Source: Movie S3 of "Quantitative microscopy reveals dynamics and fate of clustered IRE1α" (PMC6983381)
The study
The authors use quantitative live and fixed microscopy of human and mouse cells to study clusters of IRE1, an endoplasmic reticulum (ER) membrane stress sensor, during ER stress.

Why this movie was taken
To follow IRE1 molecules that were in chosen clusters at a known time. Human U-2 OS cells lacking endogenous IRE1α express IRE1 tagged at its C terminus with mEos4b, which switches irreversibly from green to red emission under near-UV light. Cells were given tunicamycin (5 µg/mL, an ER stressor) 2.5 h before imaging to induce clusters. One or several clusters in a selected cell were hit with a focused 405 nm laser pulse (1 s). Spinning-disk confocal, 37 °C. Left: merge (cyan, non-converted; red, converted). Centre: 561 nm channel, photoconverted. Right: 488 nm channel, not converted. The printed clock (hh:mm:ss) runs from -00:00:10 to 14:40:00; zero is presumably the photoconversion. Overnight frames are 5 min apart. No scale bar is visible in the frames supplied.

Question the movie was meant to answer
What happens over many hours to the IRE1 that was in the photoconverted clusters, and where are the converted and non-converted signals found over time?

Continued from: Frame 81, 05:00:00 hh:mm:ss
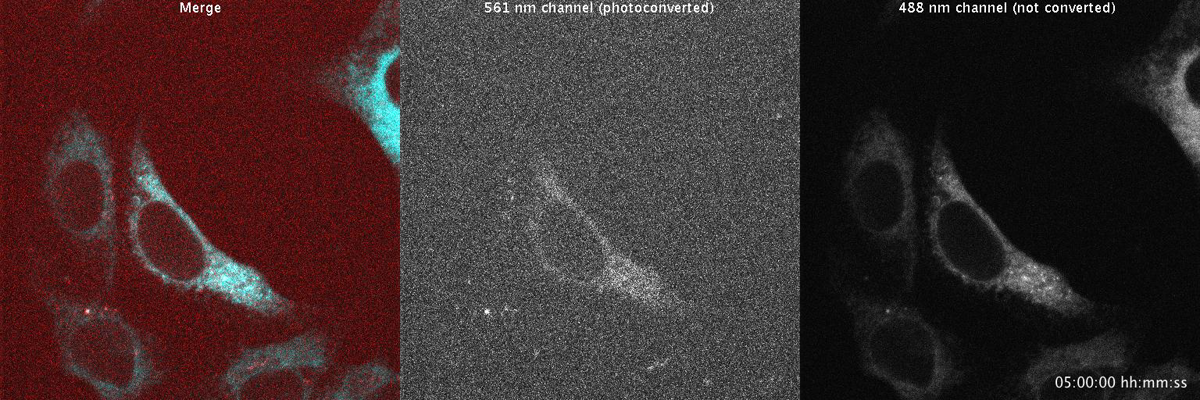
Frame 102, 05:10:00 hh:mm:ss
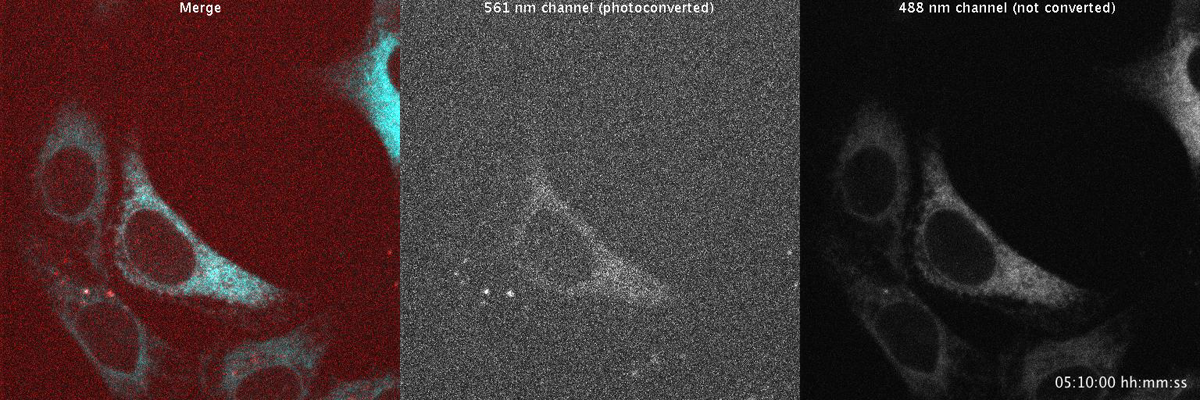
The cell has cleared nearly all of the fine IRE1 puncta left ten minutes ago, so both cohorts now lie in an almost smooth ER pattern. In the broad tapering end, the bright points seen at 05:00 have given way to an even, finely textured haze, and the small puncta in the opposite end have gone too. Loss this quick suggests that many were residual small assemblies rather than simply dense ER, which would have stayed. A slight focal shift could soften puncta, but neighbours keep clear nuclear outlines, so it is probably not the whole cause.

Converted IRE1 still fills both ends and faintly borders the nucleus, matching the unconverted pattern without a separate peak. The tagged molecules therefore outlast their clusters, at least in part, and show no abrupt loss as the last puncta disappear. The cytoplasm beside the blunt side of the nucleus has widened, so the cell is still reshaping its ER while no new clusters appear.

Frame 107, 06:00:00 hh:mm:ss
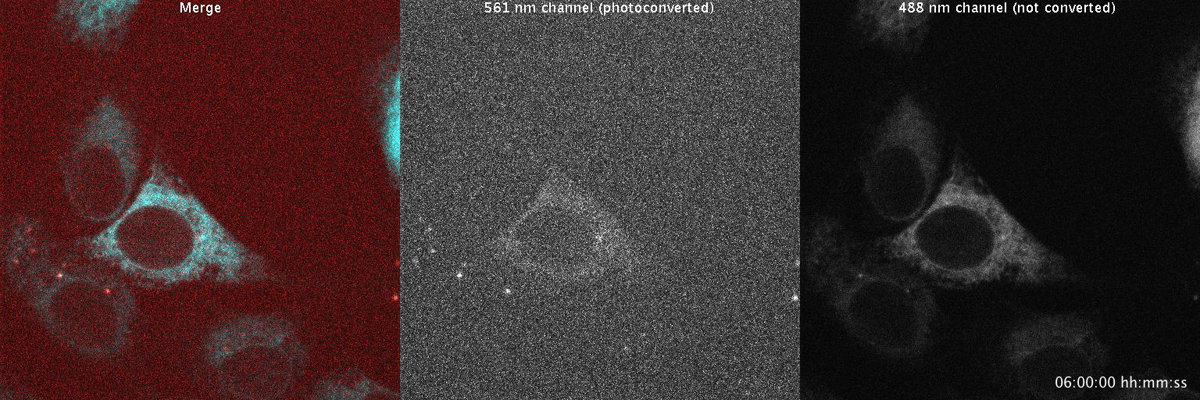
The cell keeps its IRE1 in the ER and envelope for another 50 minutes and assembles no new large clusters, even though it reshapes strongly. Its slender end thins, then draws in by 05:40. By 06:00 a broader ER-filled projection has formed nearby, the long tapering end has shortened, and the nucleus has turned. Both IRE1 cohorts follow these movements, as expected for membrane proteins dispersed through a continuous ER. Packing ER around the nucleus does not bring the clusters back, so crowding alone seems insufficient to form them here.

Converted IRE1 still surrounds the nucleus and extends into both projections, so tagged molecules remain detectable at least an hour after the last large cluster disappeared. Slight dimming in both channels probably reflects ER spreading, focus or bleaching, though gradual turnover is possible. A few brighter points beside the nucleus in both channels at the end could be dense ER or small assemblies; they are too weak to call reclustering.

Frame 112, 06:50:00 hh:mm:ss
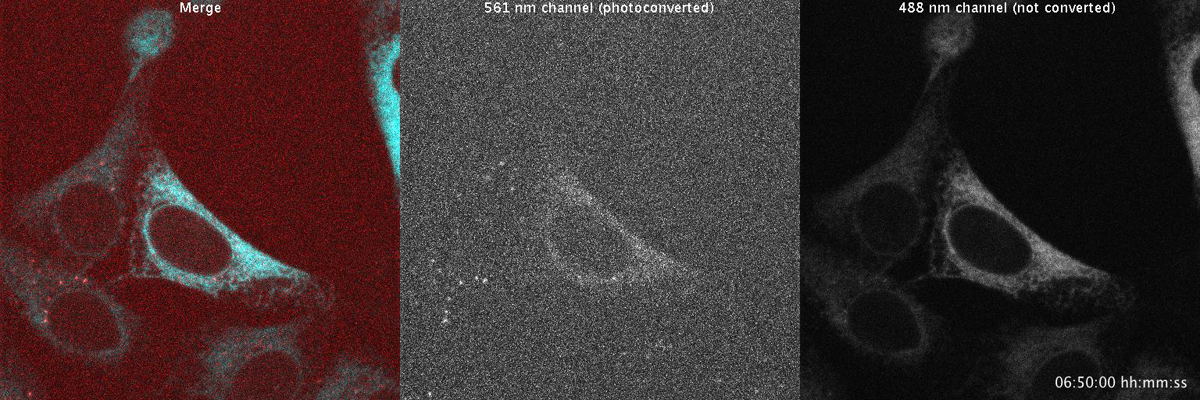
The cell keeps both IRE1 cohorts dispersed through the ER for another 50 minutes, with no large clusters returning about 9.3 h into tunicamycin. The brighter points I noted at 06:00 do not persist as bodies, so they were probably dense ER.

The cell stretches and flattens instead. Its ER lengthens toward both ends, the nucleus elongates and tilts with it, and by 06:50 unconverted IRE1 resolves into fine tubules in thin cytoplasm facing the neighbours and in a lacy sheet beyond the far tip. Dense ER remains along the opposite margin. Smooth filling of these tubules and a continuous nuclear rim suggests that the released IRE1 is mobile in ordinary ER membrane.

Converted IRE1 follows the same nuclear rim and thick ER, so some tagged molecules survive about two hours after the large clusters vanished. Its absence from the thin tubules is probably detection noise. Gradual turnover remains possible. The neighbours change shape too, yet their IRE1 stays diffuse.

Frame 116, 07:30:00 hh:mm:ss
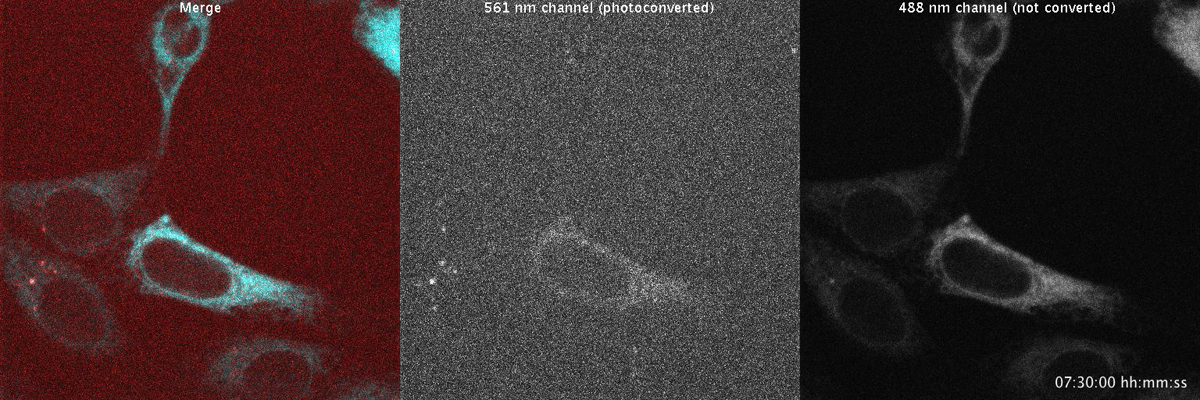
The cell keeps both IRE1 cohorts dispersed in ER and nuclear envelope, about 10 h into tunicamycin, while its shape changes abruptly. Through 07:20 it draws out a pointed projection toward the neighbour above, with a taut, concave margin suggesting tension between adhesions. By 07:30 that projection has withdrawn, probably because its attachment released and actomyosin pulled it in. The nucleus becomes narrower and turns along the cell's new axis.

IRE1 moves with the membrane: the fine tubules and lacy sheet collapse into dense ER beside the nucleus, with a small bright knob at the withdrawn tip. That knob is probably compacted ER rather than a new cluster, since no large clusters appear elsewhere. This again argues that crowding alone does not restore clusters.

Converted IRE1 extends into the projection before withdrawal, then borders the nucleus and fills the remaining tapering end. Some tagged molecules therefore survive over two and a half hours after the last large cluster disappeared, though noise prevents measuring turnover.

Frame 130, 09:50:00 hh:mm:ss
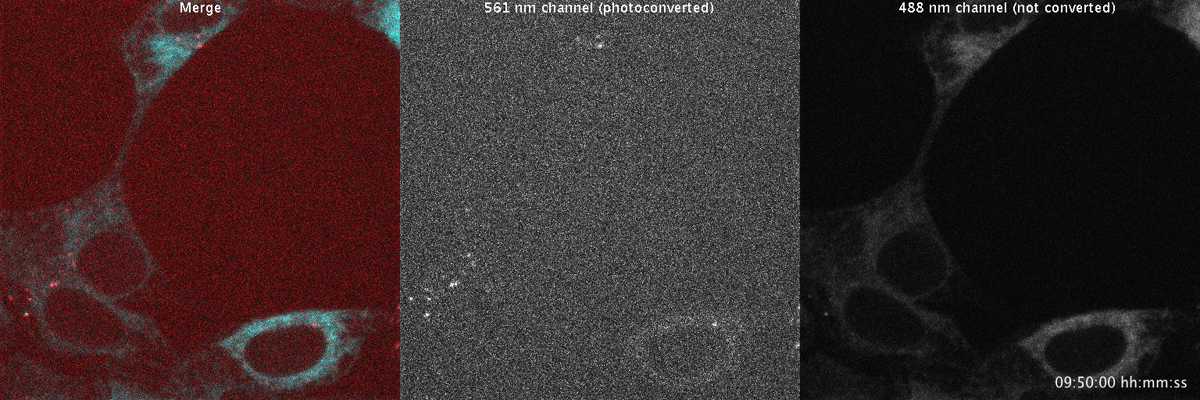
The cell keeps both IRE1 cohorts dispersed and forms no large clusters through about 12.3 h of tunicamycin, while it migrates away from its neighbours. The knob I noted at the withdrawn tip is gone by 07:50, which supports compacted ER rather than a new cluster. The nucleus and ER shift steadily, a thin process trails toward the neighbours until about 09:00, and by 09:30 it has drawn in and the cell is more compact. Smooth IRE1 fills each shape in turn, again showing that ER crowding alone does not restore clusters.

Converted IRE1 still rings the nucleus at 09:50, almost five hours after the last large cluster vanished, but it has faded toward the noise. Gradual turnover would fit, with new synthesis helping to sustain the unconverted pool, yet bleaching or focus could contribute. The lone converted-channel speck at the nuclear edge has no clear unconverted counterpart and resembles the growing number of specks in neighbours, so it is probably autofluorescent, perhaps lysosomal, material.

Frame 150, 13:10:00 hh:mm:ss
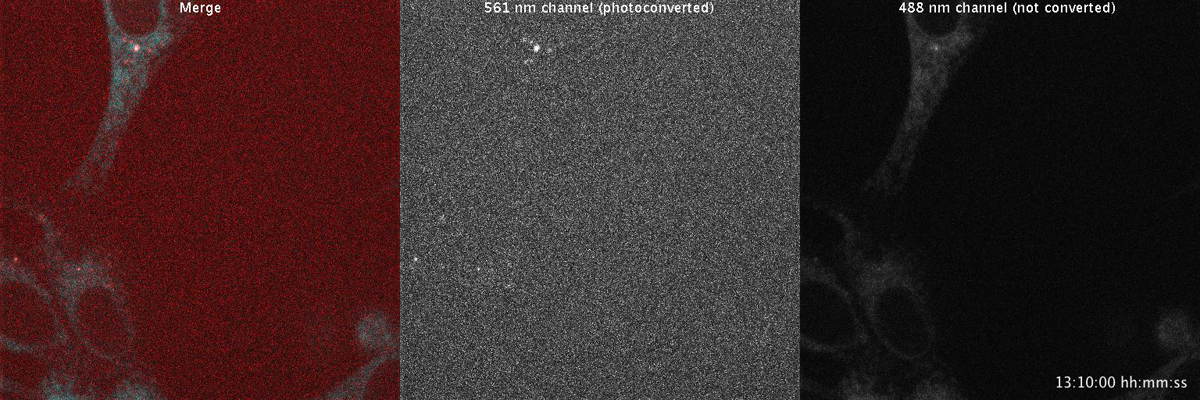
The cell keeps its IRE1 in the ER without rebuilding large clusters for as long as it stays spread, until about 12:40, some 15 h into tunicamycin. Its nucleus flattens as it draws out beside its neighbours by 12:00, and at 12:40 the cell is a compact wedge with a deeply indented nucleus. By 12:50 the spread cell is gone, and a small round cell lies close to its former edge, with unconverted IRE1 around a small dark centre. Adjacent cells keep their places and shapes, so this is most simply the same cell rounding up. Entry into mitosis is probable, but DNA is unlabelled and rounding before death is possible. At 13:10 a second, very faint body lies beside it.

Converted IRE1 dims but still forms a faint ring around the nucleus at 12:20, where untargeted neighbours show almost none. Some tagged molecules therefore outlast the last large cluster by more than seven hours. The unconverted signal dims too, so turnover, bleaching and focus cannot be separated.

An untargeted cell that extends a process toward the group carries specks, the brightest visible in both channels. They are probably autofluorescent lysosomal material, so coincident signal alone does not prove an IRE1 cluster.

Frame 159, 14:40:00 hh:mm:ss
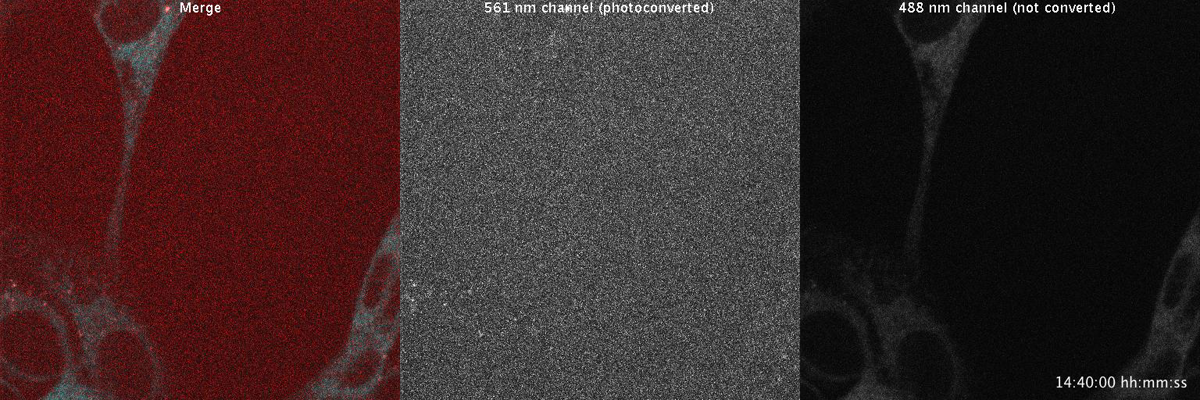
The cell has probably completed division: two similar round bodies lie side by side at 13:20, one spreads by 13:40 and the other by 13:50, and they are a pair of elongated cells by 14:40. The similar sizes and shared respreading fit daughters re-adhering after mitosis, and the round cell seen from 12:50 is the likely parent. No chromosome separation or cytokinesis is visible. Averaged over its area, the pair carries weak diffuse converted signal throughout, which untargeted cells of similar unconverted brightness lack. That supports descent from the targeted cell and suggests that some tagged IRE1 was inherited.

Both cells show diffuse unconverted IRE1 in the ER and no large clusters, about 17 h into tunicamycin, so the dispersed pool probably passed on without reclustering. The converted remnant is a small part of what filled the ER after dissolution; turnover, dilution, bleaching and geometry could each contribute. Specks that appear in the pair by 14:20 resemble the shifting ones in untargeted cells, probably lysosomal autofluorescence.

The untargeted cell meanwhile draws its process into a thin thread, its IRE1 still diffuse. Overall, the movie best supports clusters releasing their IRE1 back to the ER, where a little remains at the end.

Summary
Tunicamycin blocks N-glycosylation, and the misfolded glycoproteins that accumulate are known to drive IRE1 in the ER membrane to oligomerize. About 2.5 h into treatment, the central cell holds much of its visible IRE1 in dozens of clusters around the nucleus, while its neighbours keep theirs diffuse. By zero, laser pulses had converted IRE1 in several cluster groups. That cohort stays largely clustered for over three hours as the reshaping cell carries and packs the clusters. At 00:50, mostly unconverted clusters still lie beside converted ones, but compositions converge, and by 03:30 the clusters carry similar mixtures.

From about 03:40 the clusters shrink while IRE1 fills the ER and nuclear envelope. Loss is steepest between 04:20 and 04:50, and by 05:10 both cohorts look almost smooth. Large clusters do not return. Converted signal then fades but still rings the nucleus at 12:20. By 12:50 the cell has probably rounded up to divide; a pair of cells from 13:20 are probably its daughters.

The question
The movie answers this partly: clearly for release, not for the rate of turnover. Clustered IRE1 mostly stays in clusters for hours, then at least some returns to the ER. At 00:50, converted signal is concentrated in clusters; at 04:20, it occupies mixed bodies plus a faint ER haze; at 06:00, it surrounds the nucleus and fills the ER, matching the unconverted pattern. Converted signal summed over the cell is about the same at 05:00 as at 03:30, which argues against wholesale degradation at dissolution. Saturated clusters could hide partial loss. At 14:40 the probable daughters still carry weak converted signal that untargeted cells lack, so some of the cohort probably persists. Bleaching, dilution, focus and turnover cannot be separated in its decline.

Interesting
First, clusters persist for hours, then most large ones vanish within about 30 minutes. This could mean cooperative disassembly after a regulatory switch, perhaps dephosphorylation. I am confident of the timing in this one cell, not of the cause. Faster imaging with kinase or phosphatase inhibitors and an XBP1-splicing reporter would test it.

Second, a brighter neighbour never forms comparable large clusters, so IRE1 level alone probably does not decide clustering. Nearly half of cells overexpressing a tagged IRE1 are reported not to cluster despite splicing XBP1 (PMC9217129), so these neighbours may still be signalling. Stress load, cell-cycle stage or cofactors could decide. Confidence is moderate, because earlier clustering in neighbours was not recorded. Many cells could be followed with calibrated IRE1, splicing and cell-cycle reporters.

Third, the converted share differs widely between clusters at zero and 00:50, then narrows steadily to 03:30, before dissolution. Slow exchange through the ER or fusion could mix them. In the study's own bleaching movie, a bleached cluster regains only part of its signal over about 3.5 minutes, which fits slow exchange. Confidence is moderate for convergence and low for the route. Converting single clusters, imaging every few seconds and bleaching half a cluster would separate these routes.

